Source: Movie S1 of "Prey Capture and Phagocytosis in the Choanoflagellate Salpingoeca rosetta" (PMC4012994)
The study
The authors use live light microscopy and electron microscopy to study how S. rosetta, a bacteria-eating microeukaryote, handles its prey, in solitary surface-attached ("thecate") cells and in swimming rosette colonies.

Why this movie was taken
It is the live record of one thecate cell in culture with prey bacteria; no mutant or drug treatment is mentioned. Single panel, DIC, greyscale, with no fluorescent marker. According to the paper, a thecate cell sits in a goblet-shaped organic theca that holds it off the surface, and bears one apical flagellum surrounded by a collar of microvilli, pointing into the water. Cultures were imaged in log phase with many bacteria. The printed clock runs from 00:00:00 to 03:12:40; the caption gives it as hh:mm:ss. About 386 distinct frames would average about 30 s apart on that reading, but the interval is not stated, may be uneven, and the clock units are not certain. No scale bar is given. The last frame is almost black; the reason is not stated.

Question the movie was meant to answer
What happens to bacteria that come near or touch the cell, where on the cell, and over what time?

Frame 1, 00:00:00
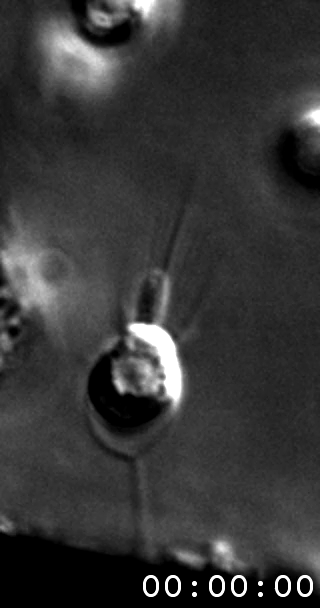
This is a single-celled filter feeder, built as a pump and a sieve on top of a phagocytic cell. From other work on choanoflagellates, the beating apical flagellum draws bacteria to the actin-filled microvillar collar, where they are trapped, phagocytosed and digested in food vacuoles (PMC10990195). The movie asks whether bacteria touching this cell follow that route, where uptake occurs, and how long each step takes.

At the start the cell is intact and positioned to feed. Its rounded body sits in the theca, whose thin wall stands clear of the basal membrane and narrows to a stalk anchored on the surface, lifting the cell into open water. The longest line, rising from the middle of the apical pole, is probably the flagellum, and the fainter lines flanking it are probably the two edges of the collar in optical section. The oval body at the apex, over a third of the cell's length, closed at its tip and far shorter than those lines, is not the collar. It is more likely a bacterium, perhaps already wrapped in membrane, lying on a face of the collar just out of focus. The granular cytoplasm probably includes food vacuoles, but DIC alone cannot separate these from the nucleus or other organelles.

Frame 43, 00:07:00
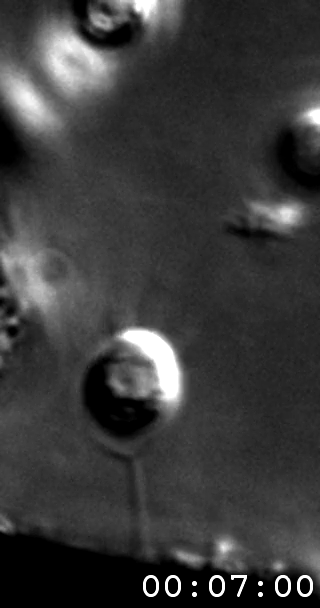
The cell's apical pole probably completes a phagocytic uptake here. The oval body at the collar base is much lower by 00:20, lingers as a small ring-like outline through 01:40 and is gone by 02:00, while the fine lines beside it remain. It sinks toward the cell and is never seen moving outward. That fits prey, possibly still wrapped in a membrane extension, being drawn in by actin-driven engulfment. A pseudopod retracting without cargo would look similar, and no food vacuole can be followed inside to confirm uptake.

The long central line that outreaches the others keeps its place and is probably the flagellum, averaged over many beats, standing between the collar's two edges.

From about 05:00 a clump of particles, probably bacteria, passes the collar's distal end, close to the flagellum by 06:40, but I see no capture. At 07:00 the collar has almost vanished and the cell looks smoother and rounder, while its stalk, the substrate and the neighbouring cells stay as sharp as before. The whole picture has therefore not gone out of focus. The cell itself has probably tilted out of the focal plane, perhaps jostled by passing bodies; collar retraction cannot yet be excluded.

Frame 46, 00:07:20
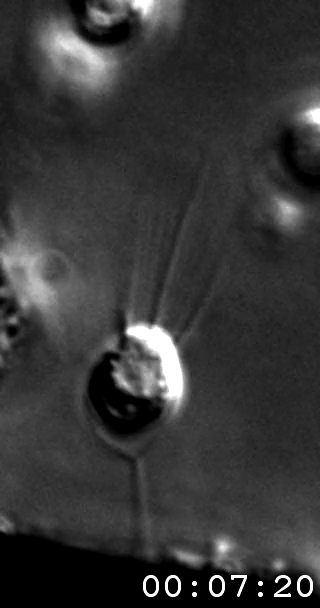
The cell's feeding collar is back in view, so it was most likely never lost. The central flagellum and the collar edges again rise from the apical pole to about their former length, and the cytoplasm looks granular again, while the theca and stalk have stayed put. Only this cell blurred at 07:00, while its substrate and neighbours stayed sharp, and its collar and internal texture returned together, so I favour the cell rocking within its theca over the collar retraction I left open. Regrowth is not excluded, but rebuilding a flagellum and actin-cored microvilli to about their full length within 20 s (if the clock is read correctly) would be very fast.

A large out-of-focus body, perhaps another cell or a clump, has left the water beside the distant neighbours, and the clump that brushed the collar's distal end is moving off; their passage could have jostled this cell, but that is a guess. I see no bacterium held on the collar and no pseudopod at its base. The cell seems equipped to filter, with no new capture shown.

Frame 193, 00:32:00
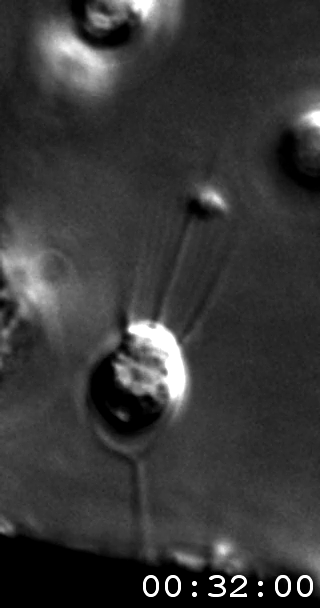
The cell now probably eats one bacterium after another, and each takes about two minutes. The clearest meals happen at the collar-base shoulder that faces the blurred cluster of neighbours. At 08:40 a small body stands there upright on a dark neck, appearing within one 20 s step. Its outline roughly doubles in area over the next minute, then shortens steadily into the cell and is gone by 11:00. At 14:40, just after a particle nears the collar, a second rod appears at the same shoulder, thickens, hooks outward at 16:00, shortens by 16:40 and is gone by 17:00. Sudden arrival at full height, swelling and then shortening toward the cell fit a bacterium carried to the collar base, sheathed by membrane and drawn in. The companion recording of egestion shows the reverse, waste leaving outward within seconds.

Other prey-sized bodies lie over the collar out of focus at 21:00 to 23:00 and 25:00 to 26:40, and both sink toward the apex before vanishing. On the opposite, open-water side a body stays from about 21:40 to 24:40, and another moves from the collar edge at 28:20 to its base by 28:40, is compact on the cell surface at 30:20, and is gone by 30:40. So uptake is not confined to one side.

Distal particles near the flagellum, as at 31:40 to 32:00, only pass. No vacuole can be traced inward.

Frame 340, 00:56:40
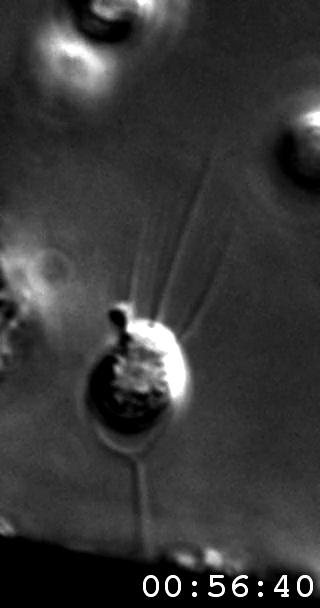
The cell feeds again after a quiet spell, and captures now show delivery as well as uptake. From about 32:00 to 45:00 nothing lasts at the collar base; particles near the distal collar at 32:00, 35:00 and 40:00 are gone within a step or two, carried past.

At 45:20 a small body stands on the cluster-side shoulder, thickens by 46:20, shortens and is gone by 47:20. At 48:40 another sits on the opposite, open-water side, joined to the cell by a short stalk; it swells through 50:00, is a compact knob on the cell surface at 50:40 and is gone by 51:00. A third, out of focus over the collar, sinks to the apex between about 50:20 and 52:20.

At 54:40 a particle lies beside the cluster-side edge of the collar, and by 55:00 a body is on the shoulder on a narrow neck, probably that particle moved toward the base in 20 s. It hooks outward at 56:00 and shortens by 56:40, so the rounded body now at the shoulder is more likely the end of an uptake than its beginning. An empty pseudopod is less likely, because the body comes from the water first. Cytoplasmic granules rearrange, but no new vacuole can be followed.

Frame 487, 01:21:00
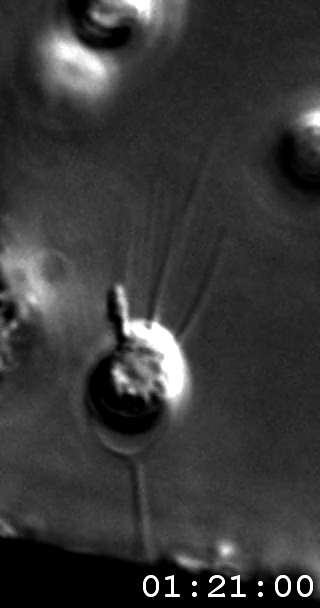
The cell finishes one meal, takes another, then waits almost 20 minutes for the next. The body at the cluster-side shoulder flattens by 57:00 and is gone by 57:20. A different one follows: an out-of-focus body lies there from 57:40 and a sharp, tall rod stands at 59:20, probably the same bacterium. It is tallest about 01:00:40, shortens at 01:01:00 and 01:01:20, and is gone by 01:01:40. So the tall rod is not the earlier body lengthening, and it shortens into the cell over about a minute, as engulfed prey would. From other work, Arp2/3-driven phagocytic cups are proposed to do this in choanoflagellates (PMC7895527).

A larger body beside the open-water edge at 01:00:40 is there for one step only; a body beyond the collar at 01:01:00 and farther out at 01:01:20 is probably the same one being swept away by the current. Small particles at 01:04:20 and 01:07:20 also touch that side briefly.

The shoulder then stays bare until 01:20:40, apart from a faint particle passing at 01:18:40, so uptake probably depends on chance encounters. By 01:21:00 a thin rod stands at the same shoulder. Internalisation is still unproven, since I can follow no new vacuole.

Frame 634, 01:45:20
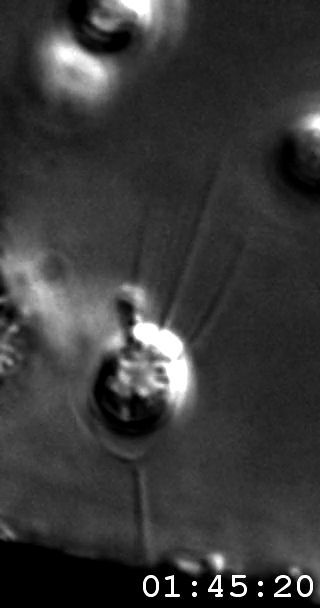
The cell repeats the same feeding sequence at its cluster-side shoulder. The thin rod leans outward at 01:21:20, hooks sharply at 01:21:40, stands upright again at 01:22:20, shortens to a stub at 01:22:40 and is gone by 01:23:00, about two minutes after it appeared. Its outline grows by about half before it shortens, which suggests membrane rising around the prey. A blurred body over the collar beside the flagellum base fades by about 01:23:40.

After a bare interval, a squat body gathers at the same shoulder from 01:32:20, is densest near 01:33:20 and is gone by 01:34:20. An out-of-focus body lies between the flagellum and the open-water edge of the collar from about 01:37:00 to 01:39:20. A short peg shows at the cluster-side shoulder at 01:41:20 for one step only, probably a brief contact or a small membrane bump.

At 01:44:20 a particle lies beyond the collar on this side, and at 01:44:40 a headed body already stands on the shoulder, so the neck and hooked head seen by 01:45:20 did not grow out of the peg. It is probably a fresh bacterium held on a pseudopod or microvilli. The apical margin has become lobed and a pale flange shows below, from cell tilt or membrane folding. No vacuole can be traced from any of these contacts.

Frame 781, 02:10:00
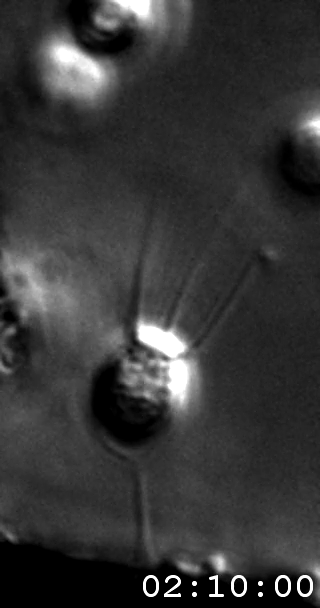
The cell clears the headed body from its cluster-side shoulder in little over a minute. The body is still tall at 01:46:00, thin at 01:46:20 and gone by 01:46:40, less than two and a half minutes after it appeared, matching the earlier meals. Engulfment is the likeliest reading, though no new vacuole can be followed among the shifting granules. A blur over the collar beside it lasts until about 01:47:20 and may be a second particle.

Uptake then pauses for more than 20 minutes, with only faint small bodies near the flagellum base, as at 01:52:20 to 01:53:00. The bacteria present are probably too sparse near the collar to keep it busy.

Between about 01:57:00 and 02:00:00 the cell reshapes its apical rim without any clear prey: the margin bulges at the open-water side, then a bump rises at the cluster-side shoulder from about 01:58:20, and both have flattened by about 02:00:20. This could be membrane ruffling, an empty pseudopod, or uptake of something hidden by the cell.

At 02:10:00 a particle, probably a bacterium, touches the tip of the open-water collar edge for one step. The flagellum shows less of its length in the same frame, more likely through focus or beat position than shortening.

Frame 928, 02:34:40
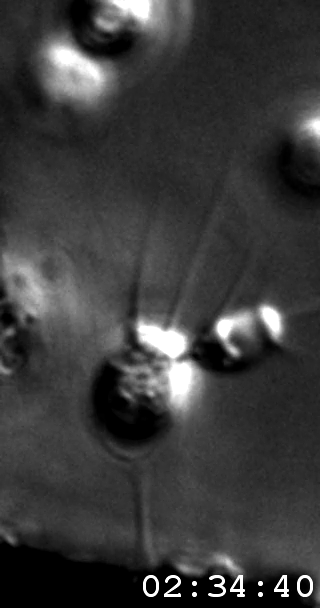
The cell handles two bacteria at once, and then a second choanoflagellate docks on it. At 02:20:00 a small body stands on the cluster-side shoulder; it hooks outward by 02:21:20, shortens at 02:22:00 and is gone by 02:22:20. Meanwhile a round body sits at the opposite, open-water shoulder from 02:20:20 to 02:23:20 and is gone by 02:23:40. Both fit phagocytic uptake, and two sites working together show the collar base can take prey around its rim.

At 02:25:20 a large blurred body sweeps in from the water and by 02:25:40 a second cell lies beside the open-water shoulder. Its arrival from outside rules out division of the feeding cell. It is nearly as long as its host, too large for ordinary prey. It backs off slightly after 02:26:40 and is close again by 02:29:00, with a tapered pole toward the collar base and fine lines, probably its own flagellum or microvilli, pointing away. At 02:32:40 it is pulled outward, a small beaded knob stays at the shoulder, and by 02:33:20 it is back, which suggests a stretchy attachment.

A blurred body inside the open-water side of the collar from 02:32:00 to 02:34:00 could be more prey. A ring-like vacuole stands out in the basal cytoplasm near 02:26:20 and fades within about a minute; it could be digestive or contractile, and no meal can be traced to it.

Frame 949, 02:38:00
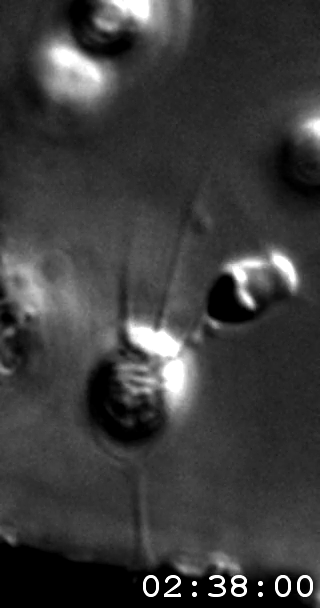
The second cell is tethered to the feeding cell, not being eaten by it. It swings outward and out of focus at 02:35:00, is back against the open-water shoulder by 02:35:40, and by 02:38:00 has swung farther out. A thin, beaded strand still links its near, basal end to the shoulder, so adhesion is now better supported. A filopodium from the visitor is attractive, since filopodia take part in choanoflagellate settlement (PMC7895527), but a membrane thread or sticky secretion from either cell would look alike. Flow or the newcomer's own flagellum may be tugging it. Both cells stay intact, which argues against engulfment or fusion.

The open-water edge of the collar is kinked near its tip while the visitor presses on it, and is hard to follow by 02:38:00.

A particle, probably a bacterium, sits on or beside the distal flagellum from 02:36:00. It is farther out by 02:36:20, hardly moves until 02:37:40 and slips only slightly inward by 02:38:00. This is a hold of about two minutes without net transport to the collar base, so it is not a capture. A vague body near the apex between flagellum and collar edge, at 02:36:00 to 02:37:20, could be prey, but its uptake is not shown.

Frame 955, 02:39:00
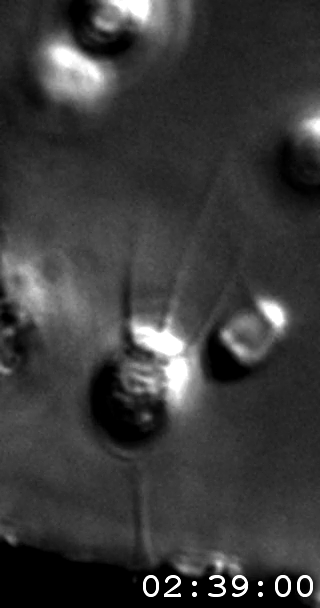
The second cell swings away and comes back, so it is probably either still loosely held or swimming close by, but the beaded strand no longer accounts for a link. By 02:38:20 it has left the collar and the open-water shoulder is bare. At 02:38:40 an out-of-focus body, probably the same cell, lies well to the side, and by 02:39:00 it rests beside the feeding cell's flank, intact. A fine line now runs from its outer end toward the distal part of the collar's open-water edge. This is most easily its own flagellum or a microvillus, since those point away from its tapered pole, though a sticking thread would look alike. Free swimming or eddying flow could also return it. There is still no sign of engulfment.

With the neighbour gone at 02:38:20, that edge of the collar stands straight and long, so it was only displaced or hidden, not damaged. The particle on the distal flagellum is absent from 02:38:20, with no visible arrival at the base, so it most likely detached and was swept off.

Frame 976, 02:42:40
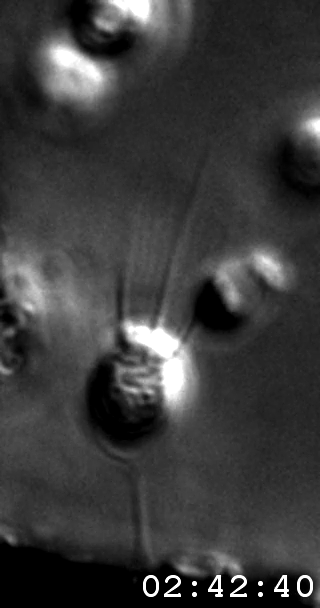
The second cell leaves the feeding cell and comes back once more, and nothing visible holds the two together in between. It presses close to the open-water shoulder at 02:39:40, lifts outward and out of focus at 02:40:00, and is gone by 02:40:20. From then until 02:41:40 the collar's open-water edge stands straight, with no thread or sign of pull. A blur well to the side at 02:41:20 to 02:41:40 is probably the same cell, and by 02:42:00 an intact body lies against the lower part of that collar edge, where it stays through 02:42:40. Swimming by the visitor, recirculating feeding flow or an unseen tether could each return it.

The flagellum and collar lean slightly away from the visitor on its return, the flagellum by about two degrees, which fits a small mechanical load.

A prey-sized particle beyond the collar at 02:39:40 shifts slightly outward by 02:40:00 and then leaves. Outflow driven by the flagellum would do that, so this is no capture.

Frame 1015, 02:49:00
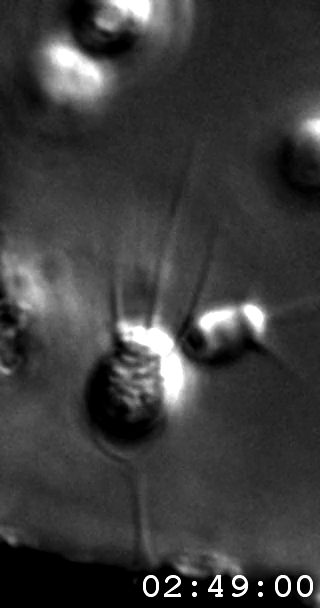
The second cell, now clearly a choanoflagellate, keeps returning to the feeding cell's collar without being eaten. Fine lines diverge from its outer end, probably its own flagellum and collar, while its tapered basal pole faces the open-water shoulder. It rests there and slowly pivots from 02:42:40 to 02:46:00, slides outward by 02:46:40, and by 02:47:20 is well clear of the collar with no visible strand. It reaches the distal end of the collar edge at 02:48:00, is away again at 02:48:20, and docks at the shoulder by 02:49:00. These round trips through open water argue against a cell merely sliding along a microvillus. They suggest a swimmer that repeatedly meets a sticky place, or one on a long thread too fine to see.

From general knowledge of choanoflagellates, the flagellum pushes a swimming cell basal pole first, so the newcomer's own beat would press that pole against its host.

The flagellum leans away from about 15 to 9 degrees while the visitor rests against the collar, and recovers only partly when it leaves.

A blurred, prey-sized body appears over the collar beside the flagellum at 02:48:40 and is lower, nearer the base, by 02:49:00; it may be a bacterium being carried in.

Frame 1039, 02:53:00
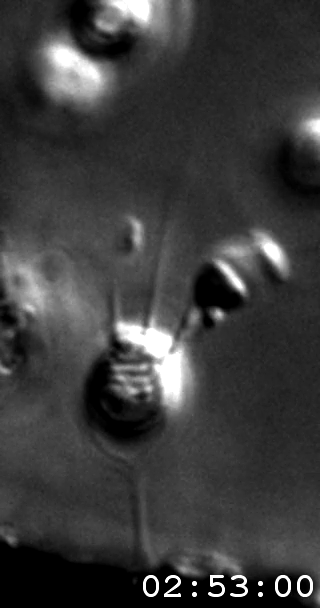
The second cell stays docked by its basal pole for over three minutes, then pulls off on a visible link, and the feeding cell probably takes in a bacterium meanwhile. From 02:49:00 to 02:52:20 the visitor's tapered end remains against or close to the open-water shoulder while its own collar end pivots toward the feeding cell's apical side. It blurs briefly at 02:51:00, probably by tilting. By 02:53:00 it lies about a body length out, with a thick, uneven strand running from the shoulder to its basal pole. The strand may be a basal filopodium from the newcomer, or the collar edge coated with adhesive or membrane, since it follows that edge's line. A small knob beside the visitor's basal pole could be a bleb, secretion or bacterium.

The blurred body between the flagellum and the cluster-side edge of the collar sinks toward the apex, is compact at 02:49:40 to 02:50:20, and is gone by 02:51:00. Descent and loss in about two minutes match the sharper meals seen earlier, so uptake is likely though out of focus. A curved particle, probably a bacterium, appears near the collar's distal end at 02:53:00, not visibly held.

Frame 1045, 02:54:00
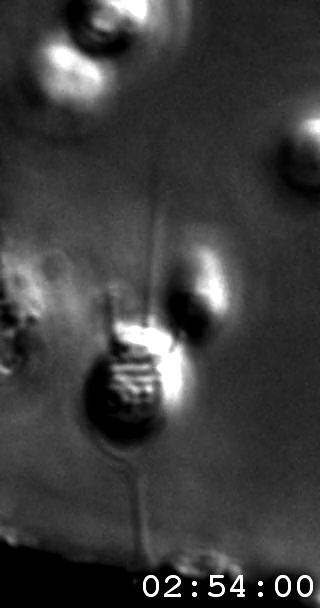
The link to the second cell holds, and the newcomer is back against the open-water shoulder within a minute. At 02:53:20 it still lies outward, but the small knob that sat beside its basal pole is now in line between that pole and the shoulder, joined to the feeding cell by a short dark stalk. The knob is therefore probably part of the link: a bead of adhesive or membrane, or a bacterium caught between the cells. By 02:53:40 the newcomer has swung in and tilted out of focus, and it stays close through 02:54:00. Elastic recoil, a shortening filopodium, or its own flagellum pressing it inward could each do this. The flagellum stands more upright as the visitor presses in, leaning away from the load.

The curved particle leaves its distal position by 02:53:20, when a blurred body appears across the cluster-side edge of the collar, and it is still there at 02:54:00. It is probably the same bacterium carried down the collar within 20 s and now held there. Uptake has yet to be shown.

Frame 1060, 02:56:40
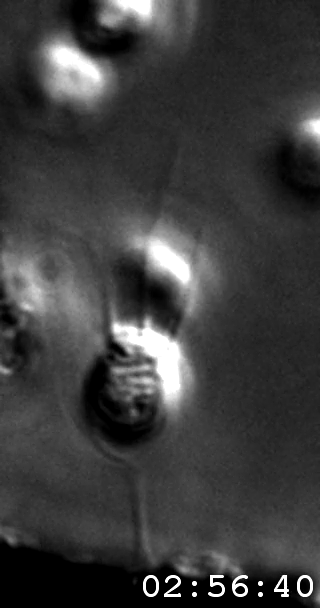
The feeding cell probably engulfs another bacterium on the cluster-side of its collar while its visitor is still docked. The body held there since 02:53:20 hooks outward by 02:54:40, stands upright at 02:55:20 with a broad base on the cell, fades at 02:55:40 and is gone by 02:56:00. Arrival from the distal collar, outward hooking, then disappearance at the base in about two and a half minutes repeat the earlier meals at this shoulder. It is too broad for a bent microvillus alone. An empty membrane flap, or prey slipping out of focus, is less likely but possible, and no vacuole can be traced. The collar edge looks straight afterwards, so it had only been bent or hidden.

The second cell stays near the open-water shoulder through 02:56:00, then shifts across the collar by 02:56:40. The feeding cell's flagellum and collar edges remain visible across and beside it, so it probably lies in another focal plane, pivoting on its link or pushed by flow. Neither cell is engulfing the other.

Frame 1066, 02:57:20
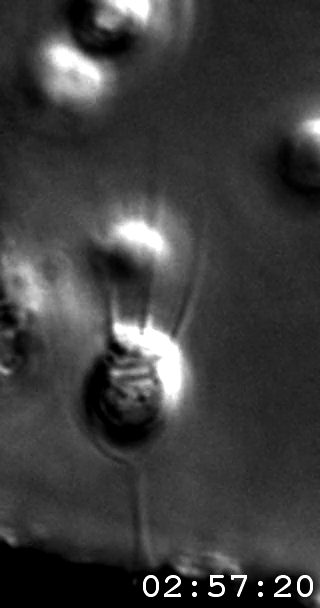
The second cell has moved off the open-water shoulder and now lies over the distal half of the collar, between the flagellum and the cluster-side edge. Most of the shift is complete by 02:57:00, and it then barely moves through 02:57:20, blurred but apparently whole. The shoulder is bare and the open-water edge of the collar stands clear, with no strand to the newcomer, so my reading of it pivoting on a shoulder link is not supported here.

Its pause suggests a new hold, probably on the microvilli, since flow from a beating flagellum should push a free cell outward through this region. It could instead sit in front of or behind the collar, out of that flow, or on a tether too faint to see. The long line that shows beyond it is probably the feeding cell's own flagellum, though it could be a process of the newcomer.

No prey capture is visible.

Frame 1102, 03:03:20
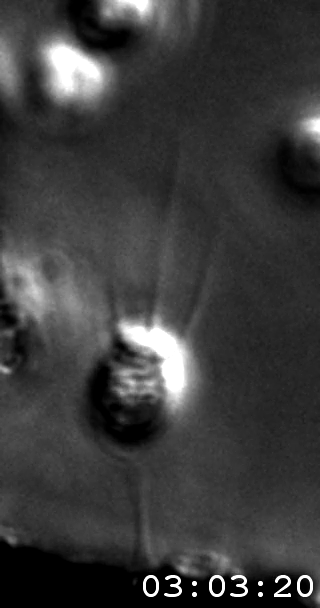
The second cell stays over the distal collar for over three minutes, then separates from it without being eaten. It stays blurred and nearly still through 03:00:40, as a weakly held cell might, or one out of the main flow. At 03:01:00 it has jumped farther out and looks two-lobed, probably from turning, at 03:01:40 it is farther still along the line of the flagellum, and by 03:02:00 it is gone. Steady outward motion fits flagellar outflow carrying it off once a weak hold failed, or its own swimming. A body newly beside the distant neighbours from 03:02:00 could be the same cell.

The long distal line remains after it leaves and is continuous with the feeding cell's apex, so it is that cell's flagellum and not the visitor's. The cluster-side collar edge looks short and faint, perhaps out of focus.

A dark patch along the lower flagellum from 02:59:20 to 03:01:20 fades by 03:02:40. It could be prey inside or in front of the collar, or a membrane fold, but no uptake is visible. Small particles pass the open-water side at 03:01:00 and 03:02:20 without being held.

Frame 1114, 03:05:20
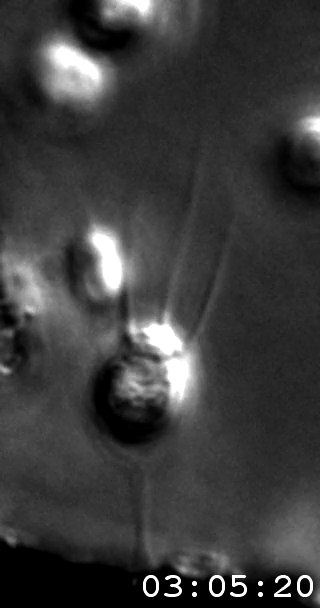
A cell-sized body, probably the second cell back again, now rests on the cluster-side of the feeding cell's collar. The body beside the distant neighbours at 03:03:20 has left by 03:03:40, just as this one appears outside the cluster-side edge, which favours one returning visitor, though its path was not seen. Its near end moves down toward the collar base by 03:05:00, then lifts slightly by 03:05:20, when it is in clearer focus and apparently whole.

Its stay of at least a minute and a half suggests adhesion. A dark, thickened line runs from the collar base to the visitor's near end, probably the collar edge itself, perhaps coated with membrane or adhesive, although a separate strand could look alike. The flagellum and the open-water edge lean away from it: the flagellum tilts from about 6 to 10 degrees, and farther by 03:05:20. This lean is opposite in direction to that seen when the visitor pressed on the other side, which supports a mechanical load. Attachment is therefore not limited to one shoulder. No engulfment of the visitor is visible.

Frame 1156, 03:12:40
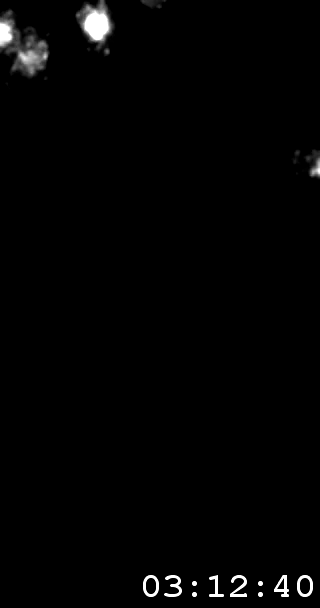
The feeding cell sheds its visitor intact and goes back to an open, unloaded collar. The second cell slides outward along the cluster-side edge through 03:05:40 and 03:06:00, and is gone by 03:06:20. The dark line beneath it remains, so this was mainly the cell's own collar edge rather than a strand. The flagellum swings back from about 15 to 8 degrees, so contact was tilting the collar. It does not regain the 17 to 19 degrees seen early in the recording, so the cell has also acquired a lasting lean within its theca.

Through 03:12:20 the cell stays anchored, with nothing held at either shoulder. Prey-sized particles meet only the distal collar, as at 03:06:20 and 03:09:20, and at 03:10:20 to 03:11:00 one crosses beyond its tip and leaves. Faint parallel lines between the cluster-side edge and the flagellum are probably collar microvilli. The cytoplasm keeps rearranging, with a small ring-like body near the base at 03:09:00 that may be a vacuole, again not traceable to a meal.

At 03:12:40 the feeding cell cannot be seen in the nearly black image, which says nothing about its fate. The recording supports repeated uptake at the collar base, each lasting about two minutes, but never follows a bacterium into a food vacuole.

